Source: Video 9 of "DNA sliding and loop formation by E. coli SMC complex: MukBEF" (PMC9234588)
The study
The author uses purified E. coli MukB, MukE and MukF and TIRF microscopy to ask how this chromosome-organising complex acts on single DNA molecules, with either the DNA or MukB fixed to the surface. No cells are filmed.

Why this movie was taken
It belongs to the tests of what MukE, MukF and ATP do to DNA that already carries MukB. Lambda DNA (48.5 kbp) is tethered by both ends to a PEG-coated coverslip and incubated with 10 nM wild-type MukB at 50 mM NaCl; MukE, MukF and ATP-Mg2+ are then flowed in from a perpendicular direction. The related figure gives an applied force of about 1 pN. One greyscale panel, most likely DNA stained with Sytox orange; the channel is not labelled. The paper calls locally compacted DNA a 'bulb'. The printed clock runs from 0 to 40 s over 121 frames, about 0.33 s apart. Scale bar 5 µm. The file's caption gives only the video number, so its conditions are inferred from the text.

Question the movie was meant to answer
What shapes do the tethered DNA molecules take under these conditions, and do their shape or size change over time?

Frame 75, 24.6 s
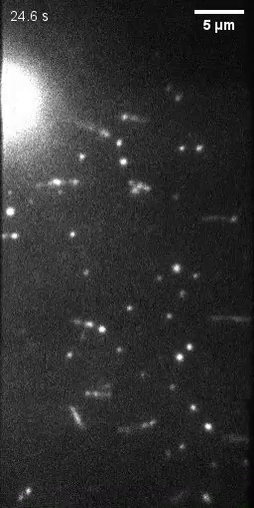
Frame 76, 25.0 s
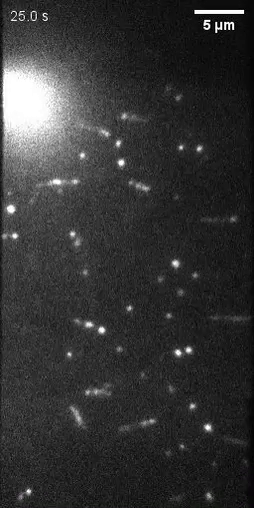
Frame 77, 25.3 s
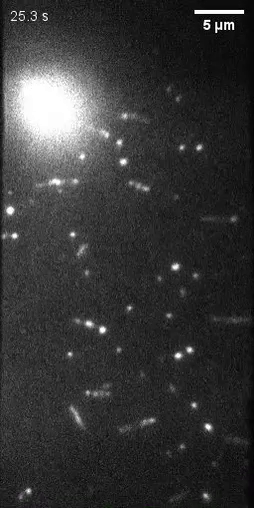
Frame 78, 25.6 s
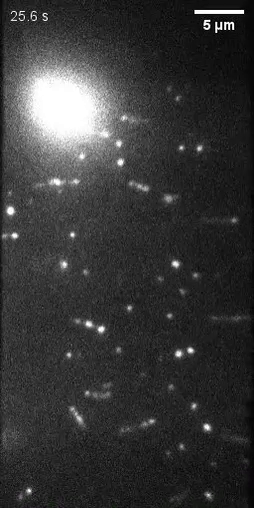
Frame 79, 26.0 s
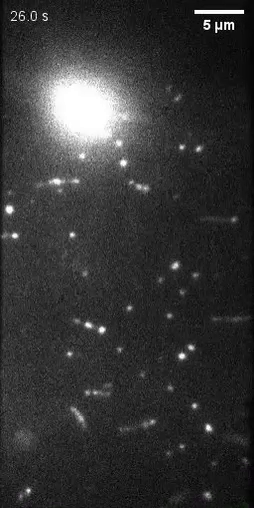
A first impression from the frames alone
A thin side strand appears at a bulb, vanishes within one frame, and the bulb keeps part of a brightness step. Seen: at 24.6 s a strand about 1.3 µm long projects from the middle bulb. It is gone at 25.0 s, and the bulb is then up to about 30% brighter (notes), with about 15% still left at 40 s. The neighbouring end bulb and bead do not lose a matching amount. Inference: the bulb took in a passing DNA fragment, a loose end or out-of-field slack, probably through MukB bridging. The gain then faded in part, so some of the DNA may have been held only loosely. This is the only contact in the movie followed by a lasting gain. One event cannot show protein action, and the large aggregate's glare was rising at the same time.

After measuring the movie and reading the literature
A compacted DNA knot may swallow passing DNA
In one event, a thin strand touches a protein-compacted DNA knot for a single frame and the knot is then about 25% brighter, still 15% brighter at the end; it may have taken in a short piece of DNA, but whose DNA it was, and what held it, is untested.

A tethered DNA molecule at left-centre carries a middle bulb and a brighter end bulb. In frame 75 alone a thin strand about 1.3 µm long stands out from the middle bulb, off the tether axis. Its line contrast is 8.7 grey levels against -2.2±2.2 in the other 120 frames, and a blind detector found it again.

From frame 76 the bulb is brighter: background-subtracted signal goes from 7889 to 9884 and is 9043 at the end, with the best change point at frame 76. It is the strongest sustained up-step among 71 spots, though a trend-corrected detector ranks it third behind two traces disturbed by a passing object and by glare. The end bulb, left spot and beads do not step. Glare moves the local background by a few grey levels only.

The first reader saw half the gain fade. The bulb was already dimming; above that trend the excess stays at 27-31%, so release is not shown.

What is untested is the cause. The strand's flux is comparable with the gain and the neighbouring parts of the molecule do not pay for it, so DNA from outside the visible field may have joined the bulb. It could be a passing fragment, or the molecule's own slack or loose end. Two measurements weaken the fragment reading: the bulb only returns to its brightness in the first 20 frames, and the whole-molecule rise is no longer clear by the end. A bulb moving closer to the glass would also brighten, as the paper warns; height was not measured. Of 29 grouped contacts in this movie, one is followed by a clear lasting gain, and one bead contact by a smaller one. In the parts of mmc5 and mmc6 searched, 0 of 2 movies repeat it; mmc5 does show recoil of a molecule's own DNA.

The supplementary list implies that this movie is Video S7, compaction by MukB-EQ or MukB-DA without MukEF, not the wild-type wash in the background.

The source does not report the event in the text searched or in Figs 2 and 3. Bridging by SMC proteins is known; the nearest opened paper shows bridging-driven condensates merging on one DNA. The single candidate here would be a new case of that activity. Needed: free DNA in a second colour, faster frames, a no-MukB control.

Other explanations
1. Own slack, loop or loose end recoiling into the bulb (about 28%, part of the 65%). For: return to the opening brightness; paper says much DNA floats out of the TIRF field; in mmc5 a two-ended molecule collapses into one brighter spot between sampled frames 460 and 469. Against: bulb-to-bulb distance unchanged, 14.0 to 14.1 px; the strand is off the tether axis. Not excluded.
2. Bulb moved nearer the glass and brightened without gaining DNA (about 27%). For: the source names this effect; slow dimming then recovery fits a height change. Against: end bulb of the same molecule does not brighten, lateral fluctuation similar. Height was not measured. Not excluded.
3. Coincidence of strand and step (about 5%). Steps this strong are otherwise absent among 71 spots, apart from disturbed traces.
4. Glare or background artefact (under 3%). Survives local subtraction and outlasts the glare; many spots nearer the aggregate fell.
5. ATP-driven loop extrusion. Not supported: it appears within one 0.33 s frame, and the video list suggests mutant MukB without MukEF.

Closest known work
Nearest opened: PMC13539107 (passages): ATP-independent, bridging-driven SMC-DNA condensates that coalesce on the same DNA. Same: SMC-compacted DNA merging by bridging. Differs: eukaryotic SMCs, in cis; no uptake of a passing fragment in the passages read. Left as new: a single candidate for uptake of unseen DNA by a MukB-type bulb.
PMC9234588 (source, opened): bulbs by MukB, EQ and DA; surface-held MukB captures DNA; no live uptake by a bulb.
PMC4725763 (opened at passages): B. subtilis SMC clusters condense flow-stretched DNA by bending and bridging; ATPase mutants too; no capture from solution in the passages read.
PMC8934648 (opened at passages): MukB condenses nicked plasmid, loops held by associating dimers; biochemical.
PMC6881171 (abstract only): cohesin bridges two DNAs in one step; needs ATP and a loader.
PMC12865461 (abstract only): yeast condensin as a transient intermolecular crosslinker.

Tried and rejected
Glare, background, saturation, repeated frames and drift do not explain the step. Transfer from the end bulb: it loses about 500 of about 2000 and was already declining. Slack uptake seen as a changed bulb-to-bulb distance: not found. Release of part of the gained DNA: not needed. Trend-corrected step search: the event ranks third in the main movie; in the parts of mmc5 and mmc6 searched, only the tether-collapse step exceeds z 4.9. In the untrended search mmc6 gives many larger rises because compaction is in progress, so its early part is no control. Kb calibration from other tethers failed (negative fluxes).

